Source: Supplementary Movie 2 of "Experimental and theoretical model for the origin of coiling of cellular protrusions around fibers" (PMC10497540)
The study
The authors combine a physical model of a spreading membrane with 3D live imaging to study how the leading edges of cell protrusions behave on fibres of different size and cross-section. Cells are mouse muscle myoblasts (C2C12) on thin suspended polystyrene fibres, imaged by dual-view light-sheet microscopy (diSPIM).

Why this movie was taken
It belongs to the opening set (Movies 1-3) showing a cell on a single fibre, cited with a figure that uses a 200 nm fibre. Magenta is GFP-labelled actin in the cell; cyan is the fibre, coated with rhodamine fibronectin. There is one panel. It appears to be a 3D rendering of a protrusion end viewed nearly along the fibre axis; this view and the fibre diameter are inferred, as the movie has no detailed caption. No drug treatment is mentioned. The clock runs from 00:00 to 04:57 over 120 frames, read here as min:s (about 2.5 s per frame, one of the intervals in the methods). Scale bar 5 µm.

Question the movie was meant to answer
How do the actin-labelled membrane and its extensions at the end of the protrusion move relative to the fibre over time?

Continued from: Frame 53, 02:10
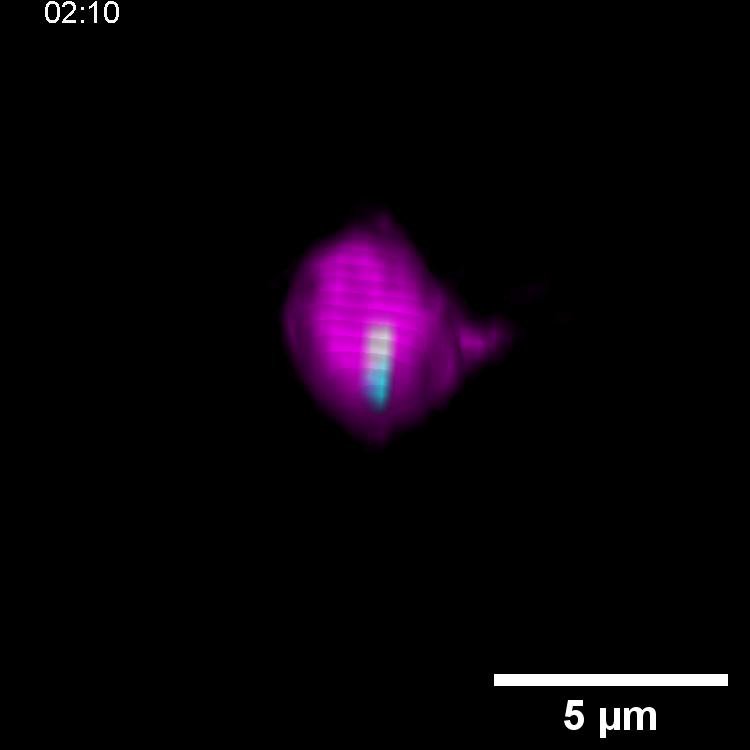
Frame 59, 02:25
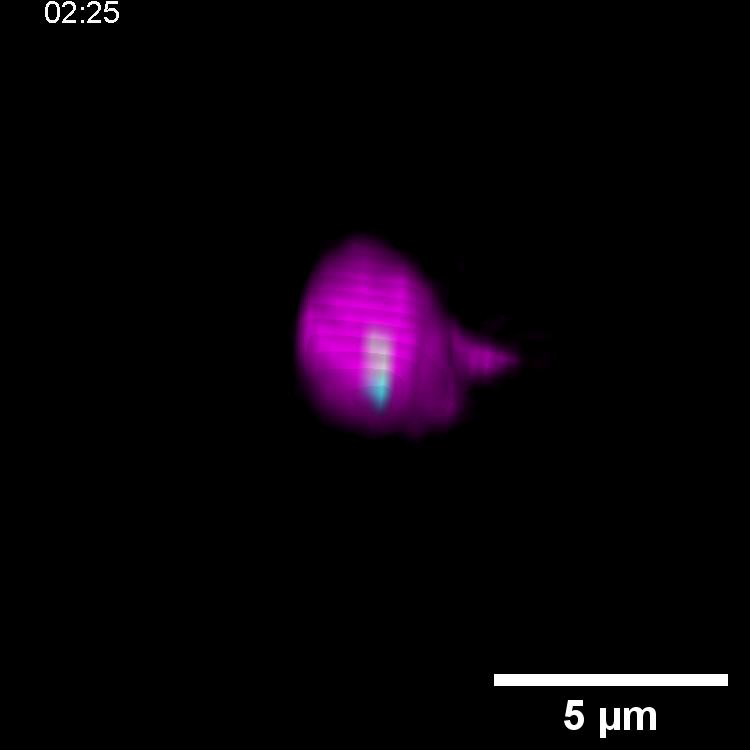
The myoblast trims its leading edge into a smooth dome on the fin and trailing-flank sides, while the opposite edge keeps remodelling toward the stalk. The crest's small peak blunts by about 02:15 and is gone by 02:20, with a loss of roughly 0.5 µm of reach. The trailing flank draws in by about 0.3 µm, and dense GFP-actin now reaches its margin where a dimmer rim stood. The flank is probably retracting its thin outer sheet while the core pushes forward: the front of what is very likely this protrusion moves about 0.3 µm along the fibre in the companion whole-cell movie, so more of it now meets the end of the imaged stretch.

The opposite point shifts toward the stalk by about 0.7-1 µm within 2-3 s, then more slowly broadens into a blunt corner, as if a spike became a sheet or a fold opened. The stalk tips about 0.6 µm to meet it, keeping its reach while its base fills in to form a cone. This continued convergence again favours local actin turnover over rotation of the whole protrusion, although tension in the membrane between them could also draw them together.

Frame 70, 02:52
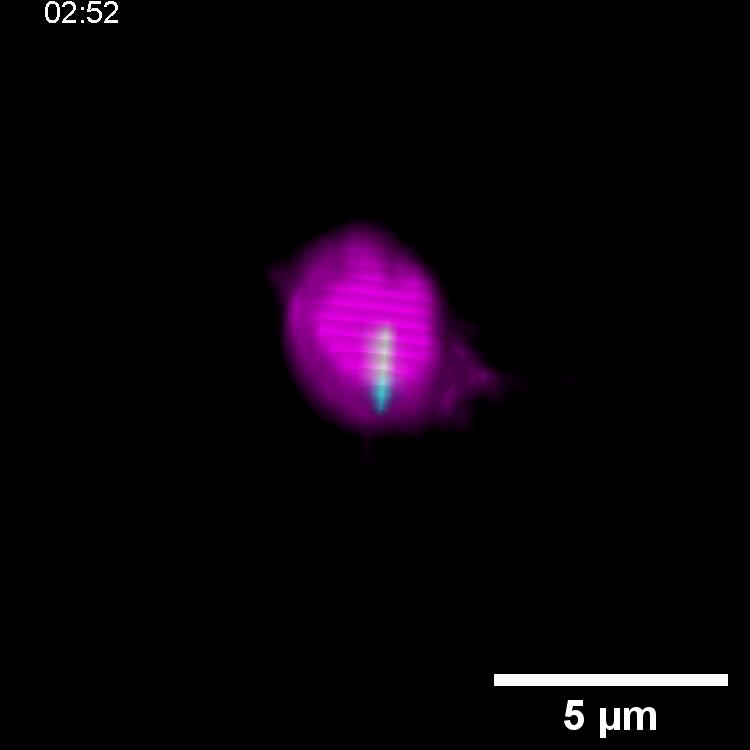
The myoblast stops trimming its cap and begins spreading thin membrane and fine spikes around it again. The convergence of stalk and opposite corner resolves into a shared, dim sheet. The stalk keeps tipping toward the corner, by another 0.5 µm or so, and loses about 0.3-0.4 µm of reach. The cap draws in behind the corner, and by 02:47 their outer ends form a ragged web with a downward prong. Loss of dense actin from the stalk, leaving membrane stretched between weak ribs, would explain this; so would a fold turning face-on.

The trailing flank raises a corner by 02:35, loses it by 02:47, then shows a point nearly 2 µm closer to the fin by 02:52, another restart rather than sliding. A dim rim returns there as the margin advances about 0.3 µm, probably a thin sheet re-forming outside the core. Dense GFP-actin meanwhile widens toward the stalk side, and the fibre's covered part lengthens slightly. More of the tip has therefore probably reached the end of the imaged stretch, with no need for actin to flow inward. A faint spike about 1 µm long leaves the opposite side, probably a filopodium.

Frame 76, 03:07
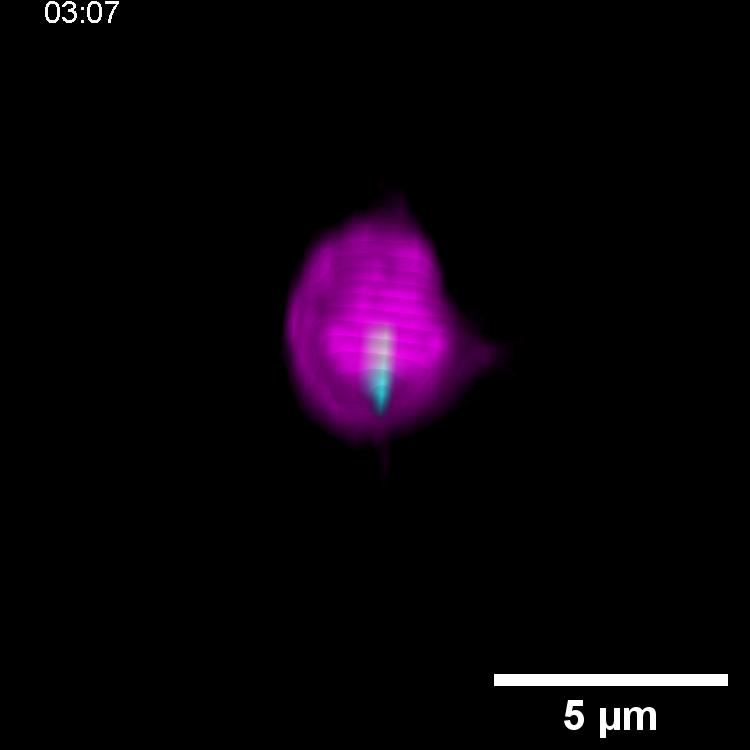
The myoblast now carries a thin protrusive peak around the fibre as a travelling feature. The trailing flank's point widens into a faint veil by 02:55, then its peak passes over the cap in every successive frame. It reaches the crest about 3 µm away by 03:07, in the fin's original sense. This continuity differs from the earlier restarts. A wave of actin assembly running along the edge would explain it, as would a ruffle or sheet swinging bodily; the shoulder ahead of it draws in until about 03:00, then refills.

On the stalk side, the web loses its downward prong within a few seconds and smooths into a cone whose tip moves roughly 0.5 µm toward the crest, mostly after 03:00. The opposite directions again argue against rigid rotation. Dense GFP-actin withdraws from the crest toward the fibre as grooves widen on the trailing flank, and it covers a little less of the fibre. Part of the tip has probably drawn back slightly along the fibre, exposing folded sheet behind it, though actin disassembly could contribute. The filopodium-like spike opposite fades and reappears, so it has not clearly grown.

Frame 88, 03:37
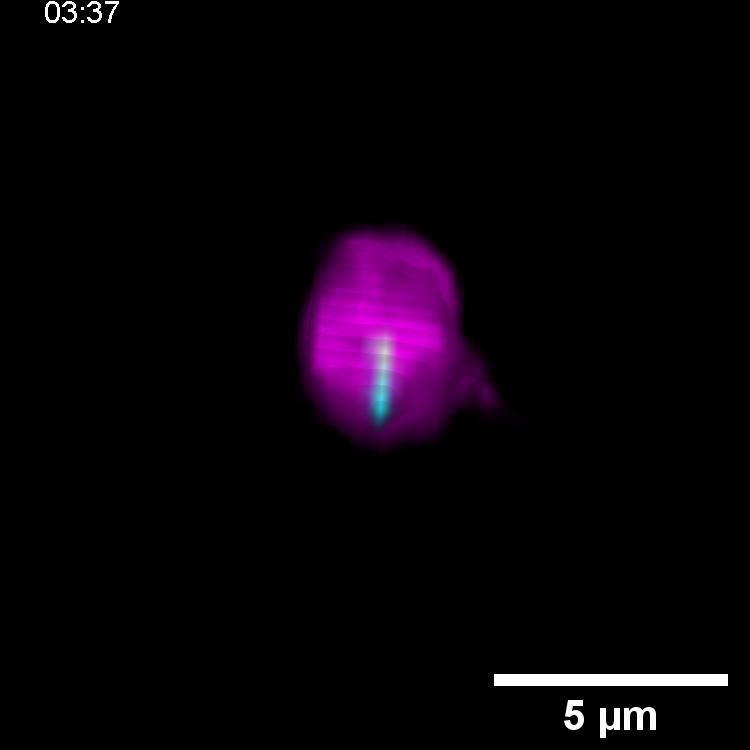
The myoblast draws its edge into a smoother cap while the stalk-side cone ends about 1.3 µm farther from the crest, now in the fin's original sense. The crest's peak is gone by 03:12 as the shoulder ahead of it bulges about 0.4 µm, so the travelling wave or ruffle may have passed onto that shoulder before flattening. The cone swings past its final position, to almost 2 µm by 03:22, the same way as the shoulder. A shared swirl or pull through the membrane is therefore plausible here, although my earlier evidence against rigid rotation still stands.

The cone then comes back by roughly 0.5 µm over about 5-10 s as its far corner fades, and its web frays and narrows to a thin, actin-marked rib, again suggesting that bundles outlast the sheet between them. The opposite spike disappears by 03:17. Dense GFP-actin spreads toward the trailing flank, whose dim, grooved rim is largely lost by 03:37, probably as thin sheet folds back onto the core. An actin-rich arc now edges the shoulder, perhaps a new ruffle or a fold seen edge-on.

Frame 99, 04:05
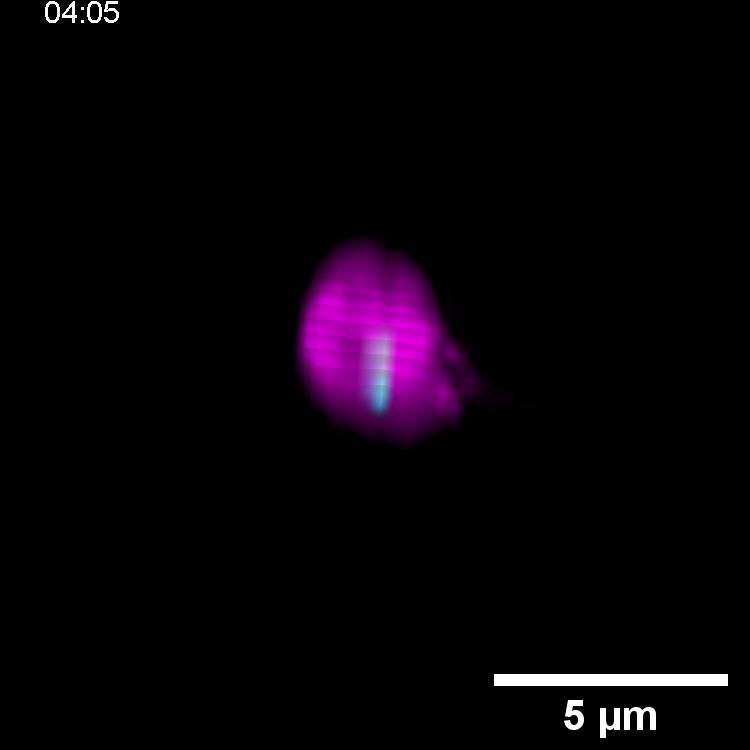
The myoblast carries the actin-rich arc from the shoulder to the base of the stalk-side cone, again in the fin's original sense. The arc first thickens, then compacts by 03:47 and lingers on the shoulder until about 03:57. It then stretches toward the cone and reaches it by 04:05 as a small looped fold, about 1.6 µm from its start. The shoulder draws in by roughly 0.5 µm behind it, so a ruffle folding back and sliding along the cap fits well, though a wave of actin assembly could look similar.

The cone's rib does not simply persist. A dim sheet refills around it by 03:47-03:50, then withdraws to beads and a faint wisp, while an actin-bright lump forms on its side nearer the opposite edge. The ruffle may therefore be merging with the cone.

GFP-actin now overlies almost the whole visible fibre, so the protrusion has probably covered more of it. The dense actin lies on both sides of the fibre and, by 04:05, is parted by a dimmer strip, perhaps two core bundles or a fold. The crest narrows and lowers by about 0.3 µm, so activity now concentrates on the stalk side.

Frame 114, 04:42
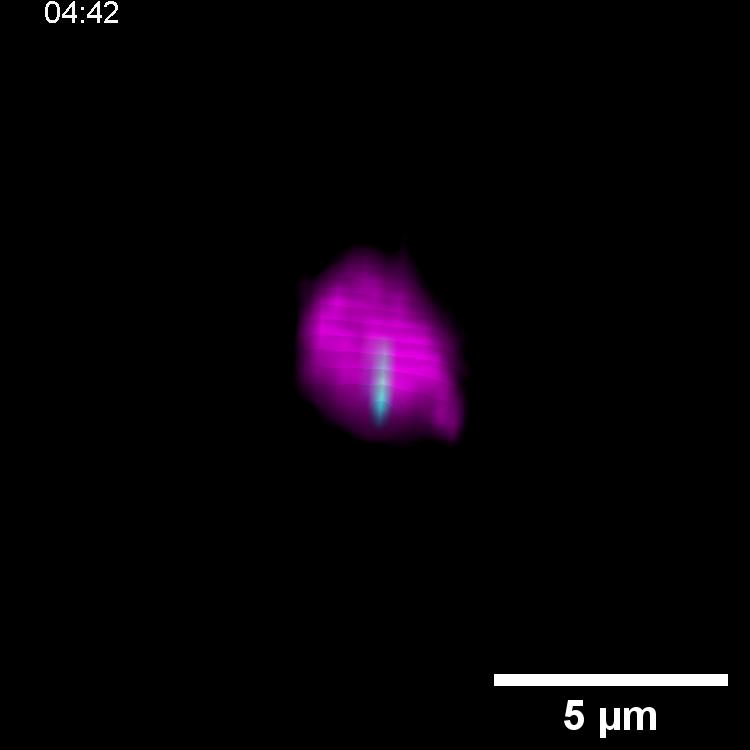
The myoblast is folding its stalk-side cone back onto the cap, leaving a stubby actin-rich ridge as the main extension. The looped fold beside the cone loosens into dim sheet by 04:10, and the cone's wisp survives until about 04:17. The cone then shrinks to a ragged veil at 04:25 and is largely gone by 04:35. Meanwhile the bright lump lengthens and its tip settles about 0.5 µm nearer the opposite edge, in the fin's original sense, changing little after 04:25. This supports the merging I suggested at 04:05: the web probably collapsed onto a stiffer actin bundle, though new assembly could also have built the ridge.

Fine protrusions restart elsewhere. A short spike leaves the trailing flank around 04:25-04:30 and withdraws by 04:35, leaving a corner, and a thin spike stands ahead of the crest at 04:42. Activity is therefore not confined to the stalk side. The dimmer strip between the dense actin bands largely fills by 04:42, which makes two lasting core bundles less likely.

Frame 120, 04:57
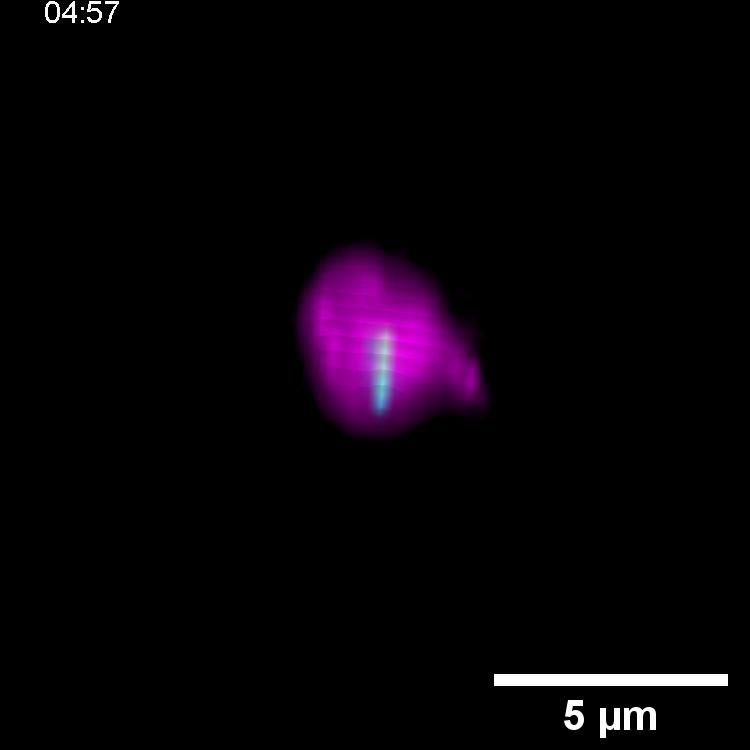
The myoblast swings its remaining ridge back toward the crest and slightly outward, so the ridge had not settled at 04:42. Its tip moves about 0.9 µm in the reversed sense, mostly between 04:45 and 04:52, and the blunt ridge sharpens into a prong. Local assembly near the tip or a pull through the surrounding membrane could drive this. By 04:55 GFP-actin gathers into a bright bead just short of a fading tip, perhaps a bundle kinking or a fold seen edge-on.

The rest of the cap rounds off. The trailing flank loses its corner by 04:50, and the margin between it and the opposite edge draws in by about 0.4 µm. The thin spike near the crest reaches out faintly at 04:50-04:52, then disappears as the shoulder beside it fills out. Dense actin breaks into patches on the trailing flank but stays on the stalk side of the fibre.

Across the movie, extensions swing both ways, collapse and restart around a stable fibre, which fits local remodelling better than steady rotation.

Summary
The myoblast grips a thin fibronectin-coated fibre and surrounds it with an actin-rich protrusion whose edge extends into unsupported medium. Actin assembly probably pushes out sheets and spikes, which contraction, inward flow and membrane tension pull back; none of these forces was measured.

At 00:00 a large fin reached nearly 5 µm from the fibre. It swept partly around it until 00:15, split by 00:22, then tipped back from 00:50 and was nearly absorbed by 01:27. Across the fibre, a prong swung about a quarter turn in the reversed sense from about 00:37 to 01:15 and became the stalk. From 01:40 to 02:25 the compact cap alternated between brief protrusion and smoothing. Thin sheets and spikes returned by 02:52. A peak crossed the cap from 02:55 to 03:07, and an actin-rich arc moved to the stalk-side cone from 03:37 to 04:05. The cone then collapsed into a ridge, which swung back as the rest rounded off by 04:57. GFP-actin meanwhile came to cover nearly all of the visible fibre, probably because the protrusion crept forward. Overall, large extensions gave way to a smaller, still active cap.

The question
The movie answers this partly. Extensions move sideways around a nearly fixed fibre by about 0.5-4.5 µm over seconds to tens of seconds, and they also lengthen, retract, split and restart. The fin's sweep (00:00-00:15), the prong's reversed swing (about 80°, 00:37-01:15) and the travelling peak (02:55-03:07, about 55°) show circling most clearly. Some spike regrowth may have contributed to the prong's swing. Opposed movements at 00:22, 02:10 and 03:07 rule out steady rigid rotation of the whole edge. I could not follow any extension through a full turn. Wrapping of protrusion tips around suspended fibres is known from other work (PMC9982589), and filopodia can swing because their actin shaft twists (PMC8960877), but GFP-actin alone cannot separate swinging membrane from actin assembled at neighbouring sites.

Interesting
First, the travelling peak moved at roughly 0.2-0.25 µm/s, faster than the later arc, which averaged about 0.06 µm/s but paused before a quicker final shift. An actin assembly wave and a sliding fold could both occur. Confidence in the movement is moderate, in the mechanism low. Imaging WAVE or Arp2/3 with a membrane marker, plus Arp2/3 inhibition, would test this.

Second, narrow ribs often outlasted the webs beside them, as in the fin (00:22-00:50) and stalk (01:12). Bundled actin may resist collapse and become a base for new sheets. Confidence is moderate, because folds can mimic ribs. Fascin labelling and depletion would help.

Third, the edge shrank as actin advanced over the fibre. The companion whole-cell movie very likely shows the same protrusion, and its front moves about 2 µm along the fibre, mostly between 00:42 and 02:25, to the end of the imaged stretch. The dense, striped actin beside the fibre is therefore probably the protrusion's interior where the image volume cuts it, and does not show sheets feeding a core. GFP in the cell body falls by about 40%, probably through bleaching, so some loss of faint edges is optical, but the projected area still falls by about a quarter after allowing for this. Confidence in the advance is good; whether it causes the shrinkage is unknown. A longer imaged stretch, a membrane-tension probe and lower-light controls would help.

